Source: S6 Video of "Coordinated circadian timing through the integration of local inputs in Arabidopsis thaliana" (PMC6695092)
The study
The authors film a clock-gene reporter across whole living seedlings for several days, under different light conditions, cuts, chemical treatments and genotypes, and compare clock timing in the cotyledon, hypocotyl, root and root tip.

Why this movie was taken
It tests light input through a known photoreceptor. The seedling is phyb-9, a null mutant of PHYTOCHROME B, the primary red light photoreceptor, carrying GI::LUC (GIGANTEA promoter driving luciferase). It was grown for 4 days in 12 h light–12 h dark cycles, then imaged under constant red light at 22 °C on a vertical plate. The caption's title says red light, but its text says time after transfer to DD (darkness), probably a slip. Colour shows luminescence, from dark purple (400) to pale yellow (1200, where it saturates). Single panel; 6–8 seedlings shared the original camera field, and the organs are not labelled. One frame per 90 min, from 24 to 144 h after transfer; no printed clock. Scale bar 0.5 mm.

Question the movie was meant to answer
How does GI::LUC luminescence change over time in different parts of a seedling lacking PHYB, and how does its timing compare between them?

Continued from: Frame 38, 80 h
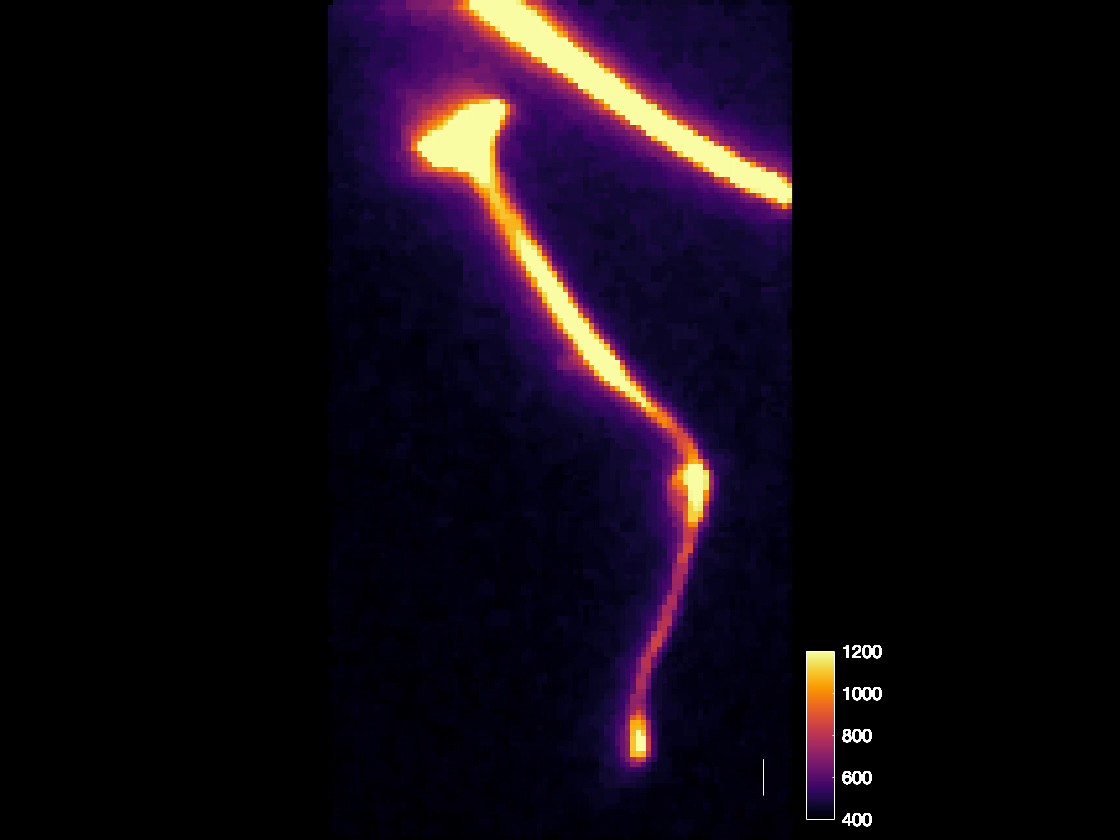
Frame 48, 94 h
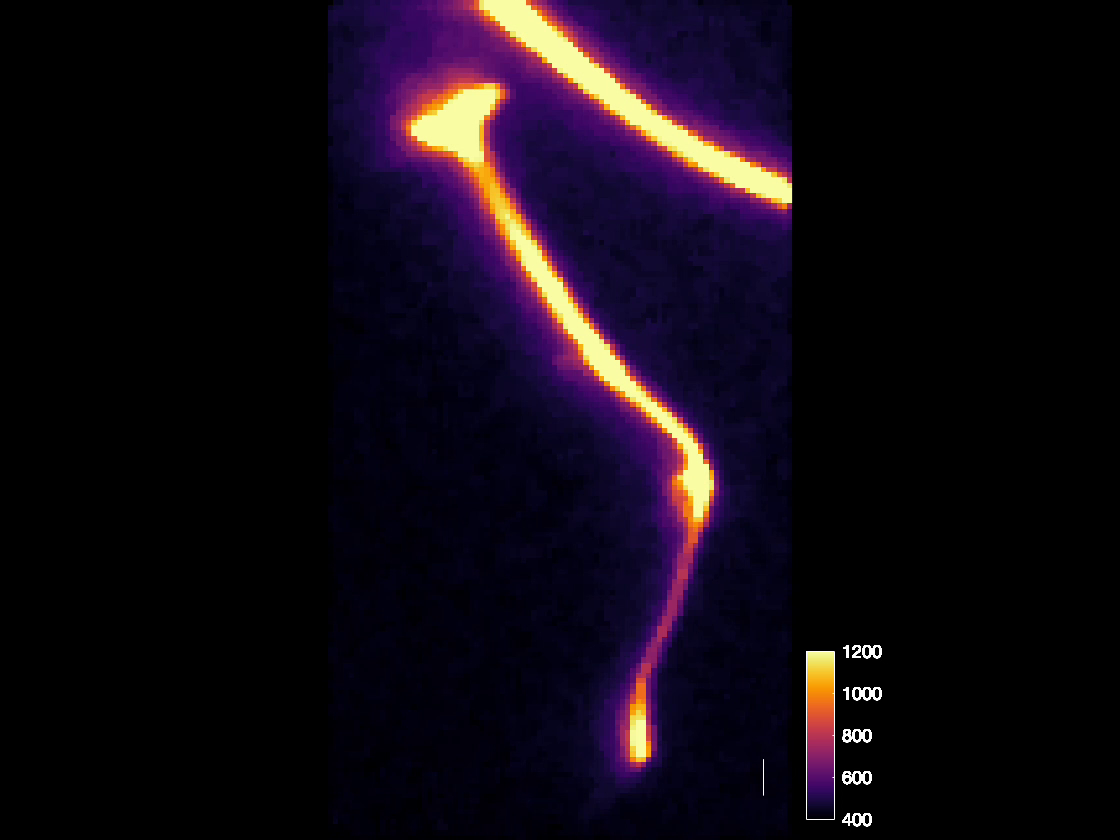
The relationship within the hypocotyl has reversed: GI promoter output now falls beneath the cotyledons while the base and root tip rise. The upper hypocotyl peaks near 84 h, when saturation almost reaches the cotyledons, then slips to about 1050–1100 by 94 h. This peak comes roughly 25 h after the last, so the 22–23 h suggested by its shallow troughs may be too short. The hypocotyl lengthens by about 0.2 mm, so dilution may deepen the decline.

The base instead bottoms out near 84 h, at about 900, and saturates by 92–94 h. In the root, cells at and just behind the tip reach their low around 84–87 h, roughly 28–29 h after the previous one, then saturate by 94 h. The middle stays near 700 and is only starting to recover. The tip-first order therefore begins a third cycle, and the root's longer interval again suggests a slower clock. PHYB is evidently not required to generate these differences, although without a wild type its quantitative contribution cannot be judged.

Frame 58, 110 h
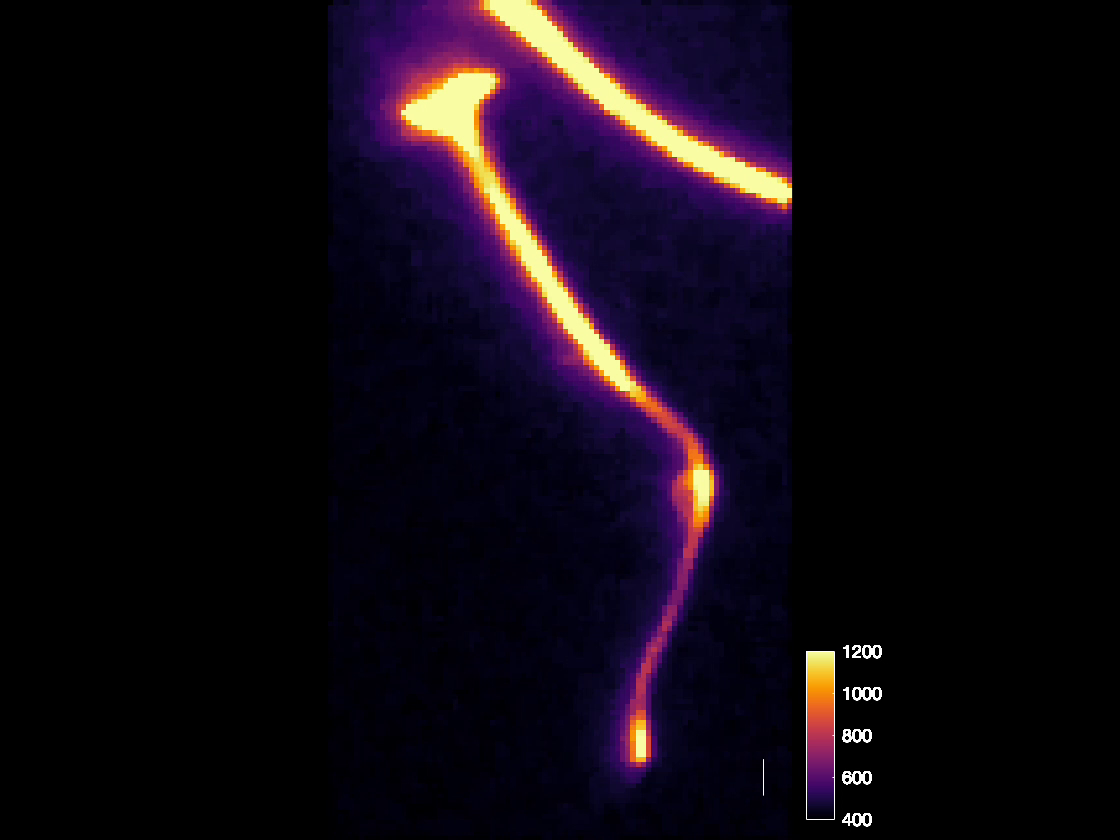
The upper hypocotyl enters another GI rise while the base and root switch off, restoring the opposite phases seen at 80 h. Beneath the cotyledons, output leaves its trough around 94–98 h, about a day after the last, and climbs to 1100–1200, staying high to 110 h. The base is still bright at 99 h, then falls to about 850 by 110 h. It began its previous decline after about 72 h, so its cycle is nearer 28 h, and its changing relationship with the upper stem fits different local periods.

The root's third peak again closes in on the middle from both ends. Cells next to the junction crest near 96 h and cells behind the tip near 98 h, falling from about 1000–1100 to 800 by 110 h. The middle reaches only about 800 near 101–104 h before dimming. This peak is lower than the last. Neighbouring cells may be losing synchrony, each clock may be weakening, or luciferin may be falling locally; the bright shoot argues against depletion throughout the plant. The hypocotyl lengthens by about 0.2 mm.

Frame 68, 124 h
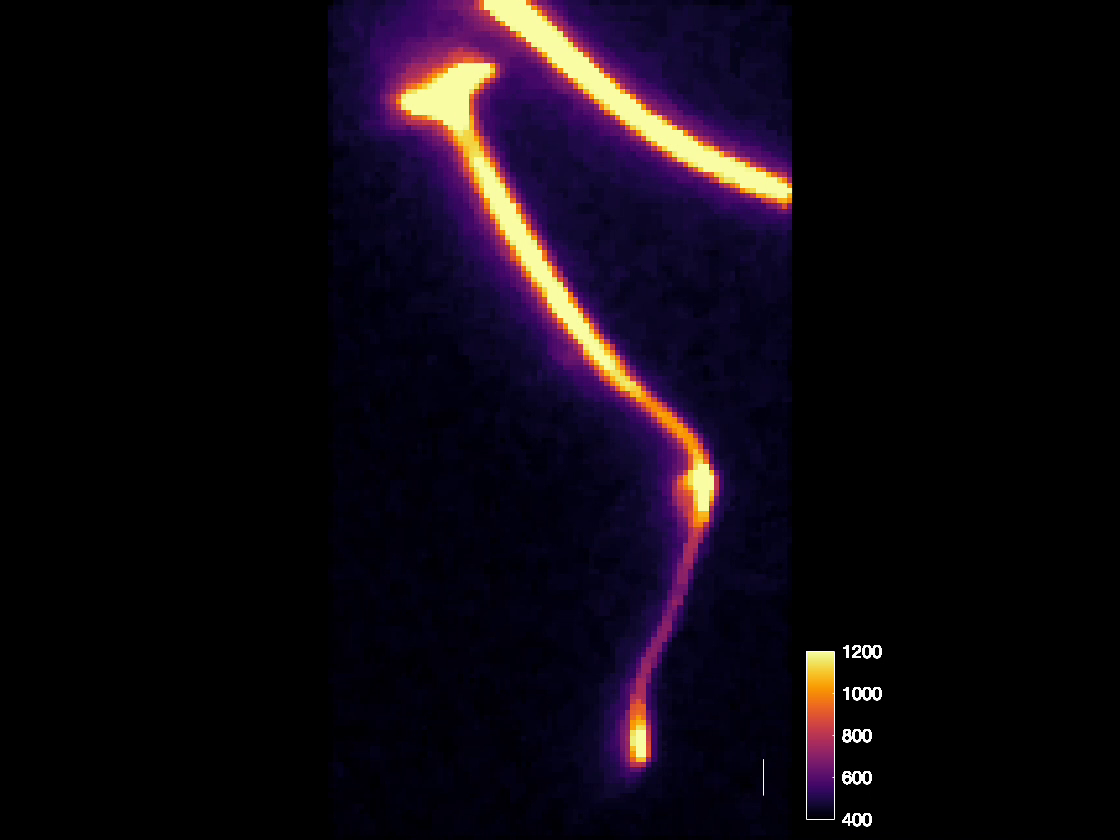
The hypocotyl's clocks have swapped roles again: GI promoter output passes a broad maximum in the shaft while the base switches back on. Beneath the cotyledons, saturation reaches highest around 117 h, then the saturated core narrows down the stem by 124 h and its lower end recedes. The base leaves a trough near 112–114 h, at about 850, and climbs to about 1000–1050. That low comes some 28–30 h after the one near 84 h, supporting a slower clock there than in the upper stem. The hypocotyl lengthens by only about 0.15 mm, so dilution could explain part of the narrowing but not the opposite trends.

The root begins a fourth cycle from its tip. The tip's saturated core is smallest around 114–117 h and then re-expands, and cells just behind it recover to about 850–900. The interval from the previous low is again close to 28–30 h. The middle stays at about 650–700, so its clocks still lag or remain weakly rhythmic. Its low output does not reflect a stopped root clock, since the tip still cycles without PHYB.

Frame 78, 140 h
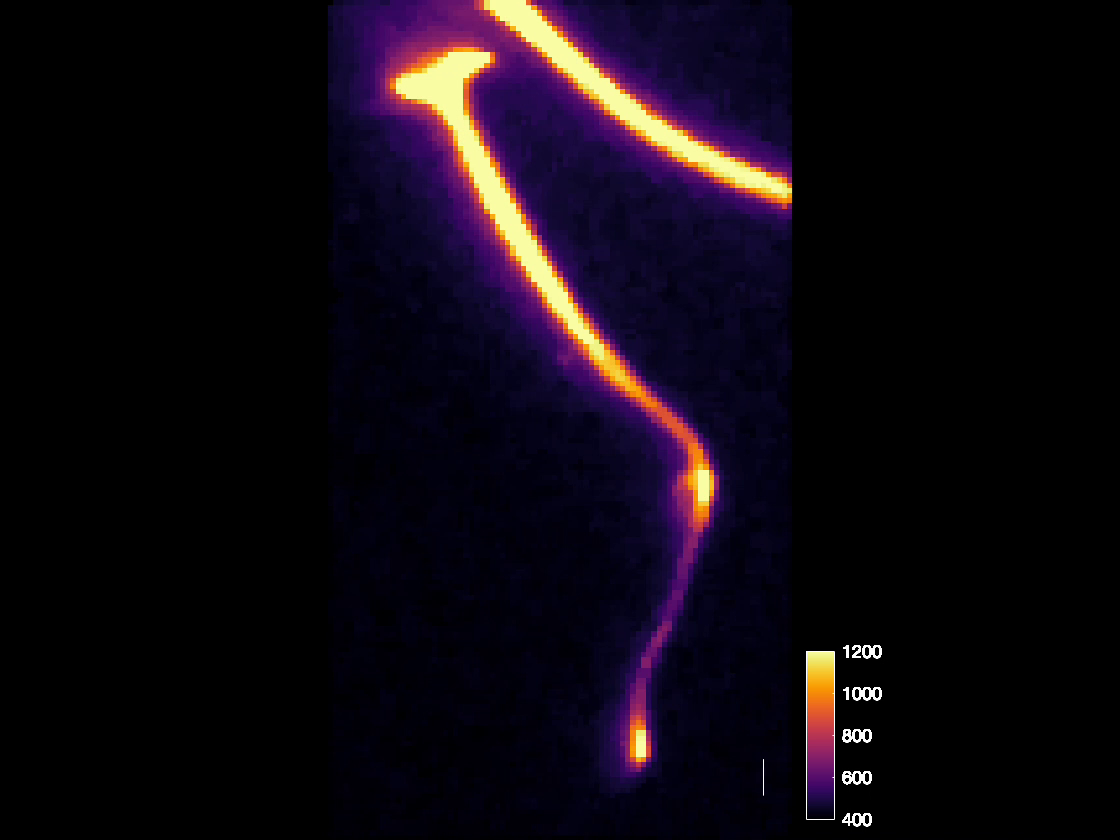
The upper hypocotyl begins another GI rise as the base and root switch off, so shoot and root clocks return to opposite phases. Beneath the cotyledons, output leaves a very shallow low around 124–128 h, then climbs until saturation joins the cotyledons by about 135 h. The intervals since the 27 h trough lengthen from about 22 h to nearly 30 h and average 24–25 h, but the last lows are faint and partly hidden above the scale, so this period is loose. The hypocotyl lengthens by about 0.2 mm, but dilution would dim it, so the rise probably reflects promoter activity.

The base peaks near 124–129 h at about 1000–1050 and falls to about 900, roughly 30 h after its previous maximum. The tip's saturated core shrinks after about 132 h, and cells behind it drop from 850–900 to 700. A weak crest of about 700 then remains in the middle root, consistent with another shootward wave, although barely above its surroundings. The wave is damped, probably by desynchrony or weaker rhythms, but differing local periods still separate the organs without PHYB.

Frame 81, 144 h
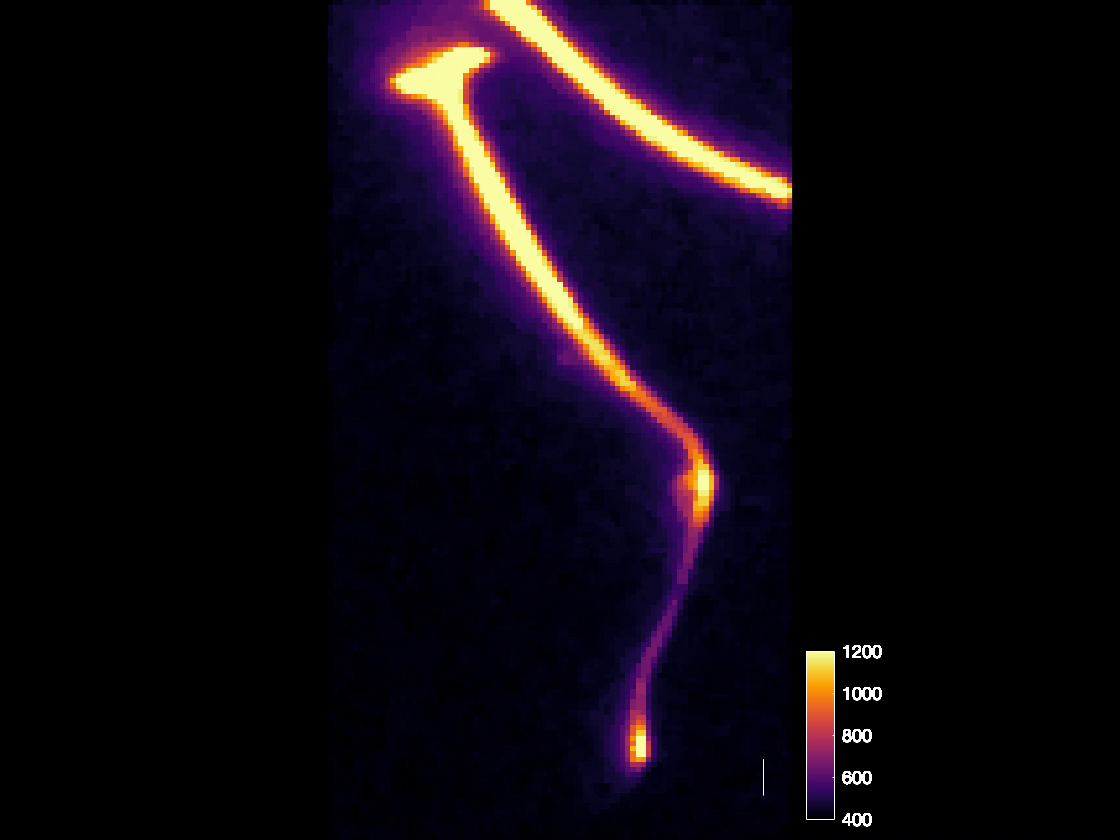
The upper hypocotyl's clocks appear to be near the crest of their GI cycle, while the base and root stay low, so the opposite phases seen at 140 h persist to the end of the movie. Saturation still reaches the cotyledons, but its lower end pulls back slightly, perhaps the first sign of decline. The base remains near 850–900, and the bright core at the hypocotyl–root junction weakens, consistent with falling promoter activity there.

The root's crest near 700 flattens to about 650, leaving the middle only weakly patterned. Cells just behind the tip edge up from about 660 to 700, perhaps the start of another tip-first rise, some 27 h after their low near 114 h. The root next to the junction is marginally brighter, too small a change to show that the wave has arrived. The tip's small core barely changes.

Across the recording, this phyb-9 seedling kept rhythms of loosely 24–25 h in the upper hypocotyl and 28–30 h at its base and in the root, with the middle root repeatedly last. Some spatial differences therefore survive without PHYB. In other work, wild-type root tips run faster than the rest of the root and phyb-9 loses that difference (PMC8935279), so a matched wild type is needed to judge how much was lost here.

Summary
In each cell of this phyb-9 seedling, clock feedback switches the GI promoter on and off about once a day, and luciferase reports that activity. After a low near 27–30 h, output rose in the hypocotyl and root by 34 h. Later cycles showed that organs were not in step. The upper hypocotyl had lows near 27, 50, 70–73, 94–98 and, very faintly, 124–128 h, averaging 24–25 h but unevenly spaced. The hypocotyl base and the tissue behind the root tip ran nearer 28–30 h, so base and upper stem drifted between similar and opposite phases, with opposition clear at 80, 110 and 140–144 h. In the root, cells near the tip led the middle by about 2 h in the first peak and about 4 h later. From the second peak, cells next to the hypocotyl junction also led, so timing closed in on the middle from both ends. These waves recurred about every 28–30 h and faded. Cells need not signal in sequence, because small differences in local period could produce such waves, with or without coupling between neighbours.

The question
The movie answers the question partly. Without PHYB, GI::LUC still cycles, and timing still differs between the upper hypocotyl, its base and the root. At 64 h both root ends lead the middle; at 110 h and 144 h the upper hypocotyl is high while base and root are low.

Cotyledon phase is hidden by saturation, as is the extreme tip for much of the movie. The upper hypocotyl's jump at 54–55.5 h coincides with a sudden bow in the stem, so its amplitude then is unreliable. Periods rest on four or five cycles in one seedling. In the paper's wild-type constant-light movie (S1), the middle root falls from about 3 to 6 h behind cells near the tip over four peaks; here the lag stays at about 2–5 h. That hints at a smaller period difference, and published work reports that phyb-9 loses the wild-type root tip's faster clock (PMC8935279). Light and seedlings differ, so the movie alone cannot show the effect of PHYB, and the caption leaves the light condition slightly uncertain.

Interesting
First, clocks within the hypocotyl run at different rates. At 110 h a bright shaft ends abruptly above a base near 850, which suggests weak coupling across that boundary. I am fairly confident of the opposite phases, but less so of the cause. Unsaturated single-cell imaging, or cutting the stem there, would test it.

Second, the hypocotyl roughly doubles, from about 3 to 6 mm, while the root gains only about 0.2 mm. The elongation fits loss of PHYB restraint; the near-arrested root could reflect poor carbon supply, red light or damage. The difference is clear, its cause uncertain. Wild-type controls, added sucrose and a meristem marker would help.

Third, the middle root's rhythm fades most, while the tip still cycles, though more weakly. Its cells may desynchronise, weaken individually or receive less luciferin. In wild-type seedlings, single-cell imaging traced such damping mainly to desynchrony (PMC5988422). I am moderately sure of the damping here. Single-cell tracking would separate the first two, and a constitutive luciferase would test luciferin supply.

